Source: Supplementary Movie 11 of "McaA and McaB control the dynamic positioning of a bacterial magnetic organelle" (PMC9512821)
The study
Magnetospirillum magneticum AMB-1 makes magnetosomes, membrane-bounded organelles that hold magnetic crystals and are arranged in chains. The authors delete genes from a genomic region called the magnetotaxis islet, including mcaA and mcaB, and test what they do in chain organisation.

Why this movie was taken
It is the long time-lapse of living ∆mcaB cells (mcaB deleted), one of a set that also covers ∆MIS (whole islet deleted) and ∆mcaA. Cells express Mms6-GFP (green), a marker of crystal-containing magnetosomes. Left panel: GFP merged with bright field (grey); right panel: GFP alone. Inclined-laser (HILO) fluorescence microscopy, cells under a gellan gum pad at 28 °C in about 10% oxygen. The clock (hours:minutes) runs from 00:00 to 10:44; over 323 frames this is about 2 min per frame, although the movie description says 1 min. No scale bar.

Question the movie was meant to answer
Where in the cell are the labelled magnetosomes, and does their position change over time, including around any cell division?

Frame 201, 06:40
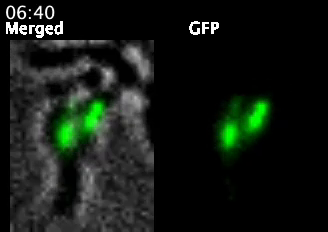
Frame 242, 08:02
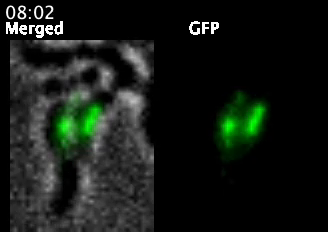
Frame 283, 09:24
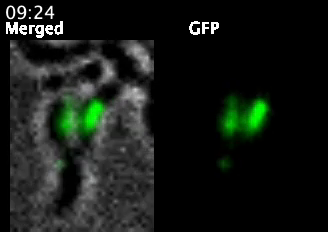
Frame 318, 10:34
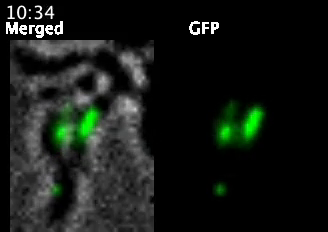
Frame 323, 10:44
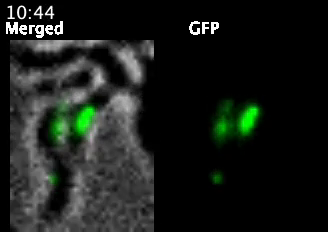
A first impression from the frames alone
A separate Mms6-GFP focus appears late and moves slowly back and forth along one side of the cell. Seen: a tail extends from the main segment for one frame at 09:16. A separate spot is present from 09:22 and visible until the end. It moves outward by a little under a cell width, pauses, partly returns, goes out again and comes back, staying on one side. Inference: freely diffusing organelles should explore the cell within minutes and directed transport should not reverse, so a few magnetosomes may be intermittently held on a lateral track, or confined to the membrane. A newly labelled magnetosome is also possible, because the spot is not followed continuously from the segment.

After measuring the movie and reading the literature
Magnetosome spot leaves chain and creeps slowly
In one bacterium lacking McaB, a small labelled spot, probably a few magnetosomes that left the main cluster, crept back and forth for over 80 minutes along the inner curve of the cell, far more slowly than published for free magnetosomes.

Not tested first: no MamK label, no mamK deletion in this strain, no fast 3D tracking and no EM exist here, so what holds the spot, and whether it holds crystals, is inference. The event was seen well once: one focus, one cell, 1 of 2 ∆mcaB movies.

The spot itself is real. After removing stage drift, a near diffraction-limited focus is fitted in all 42 frames from 282 to 323. It moves 27 px away from the parent cluster in 34 min, returns 13 px, goes out again and comes back, while the neighbouring cell's segment and the spot's own cell body barely move. The excursion is slightly more than one cell width, not a little less.

The spot stays on the left of the lower body, the concave side there in projection; the parent cluster is on the concave side of its own half. The source group places magnetosomes on the inner curvature, so no special lateral track is needed.

Free or held? Foci in AMB-1 without MamK move at 0.02-0.1 um2/min. With an inferred pixel size, this spot moves at about 0.001. Simulated free motion gives two-minute steps of at least 0.17 um; the spot's are 0.07 um. The first reader's argument against free diffusion therefore holds. Its argument against directed transport does not: linear displacement statistics and no step persistence fit a slow held random walk, yet the outward speed resembles MamK-driven movement and the first run is unusual (P 0.005, window chosen afterwards).

Where did it come from? When the spot appears, the parent loses a fifth of its displayed signal and the glow at its lower edge falls by about 70%; the neighbour is unchanged. This favours separation of existing magnetosomes. Against it, only about 60% of the loss is found in the spot, more than half of the loss is away from the edge, the spot brightens for about 18 min, and the display is clipped. A newly labelled magnetosome keeps about 0.2.

Fainter satellites leave chains in 2 of 5 other movies, both ∆MIS; the one measured moves out faster in pixels. The other ∆mcaB movie does not show it, and the WT movie's bright display could hide it. A link to McaB is not supported.

The source paper calls ∆mcaB magnetosomes randomly positioned and does not describe this event. Nearest is PMC5550748, with attachment and detachment along the axis in MamK ATPase mutants. What remains new is one slow, reversing focus with mamK present.

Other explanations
1. Directed MamK transport with reversals (about 0.3 for part of the track; a version of being held). FOR: 16-20 nm/min outward resembles 20 nm/min in ∆mcaA and 18.4 nm/min in MSR-1; MamK bleach marks move in some ∆mcaB cells (n = 10 moving, n = 24 non-moving in the Fig. 8 legend); the first outward run is unusual for a random walk (P 0.005, window chosen after seeing the track). AGAINST: linear MSD, no step persistence, range and variance ratios within random-walk simulation (P 0.23-0.24). Undecided.
2. Newly labelled or newly growing magnetosome (about 0.2). FOR: amplitude rises from 62 to 165 over about 18 min; 40% of the parent's loss is not found in the spot; Mms6 can relocalise to existing magnetosomes within about 2 h. AGAINST: simultaneous drop in the parent.
3. Free diffusion (under 0.05). AGAINST: step size and a near diffraction-limited focus. FOR: the linear MSD alone would allow it, if the object were far larger than it looks.
4. Slow membrane-bound or non-magnetosome Mms6-GFP cluster (about 0.15). Not excluded by any measurement here.
5. Drift, roll or focus artefact (under 0.05). AGAINST: fiducials and bright-field sharpness at 282. Small roll or z-motion is not excluded.

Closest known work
Nearest: PMC5550748 (opened; Taoka 2017, AMB-1, HILO). Same: moving magnetosome foci in living cells; in MamK ATPase mutants 'dynamic magnetosomes continuously attached and detached to the long axis'; ∆mamK foci diffuse at 0.02-0.1 um2/min. Different, and all that is left as new: one focus in a ∆mcaB cell with mamK present, moving about 14-140 times slower than those ∆mamK foci, with reversals.
PMC5059902 (opened at passages, MSR-1): about 18 nm/min MamK-driven chain movement; one-way, whole chains.
PMC9512821 (source, opened): MamK moves in some ∆mcaB cells; magnetosomes randomly positioned.
PMC13170167 (opened at passages): McaA-McaB-MamK interactions and MamK FRAP; no magnetosome tracking in the passages read.
PMC11332177 (opened at passages): Mms6 relocalises to existing magnetosomes; basis of rival 2.

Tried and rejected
Stage drift: large (up to about 16 px) but removed; residual motion too small. Focus jump at 282: sharpness unchanged. Duplicate frames: none. First display crop cut through the spot and phase correlation failed on some frames; both replaced. Directed motion: not separable from a random walk except in a window picked after the fact. A special lateral track: not needed, since the concave side is the usual magnetosome line. 'Directed transport should not reverse': rejected as a general rule, since filament sliding or reattachment could reverse (inference). A McaB-specific effect: dropped, not supported by the counts.

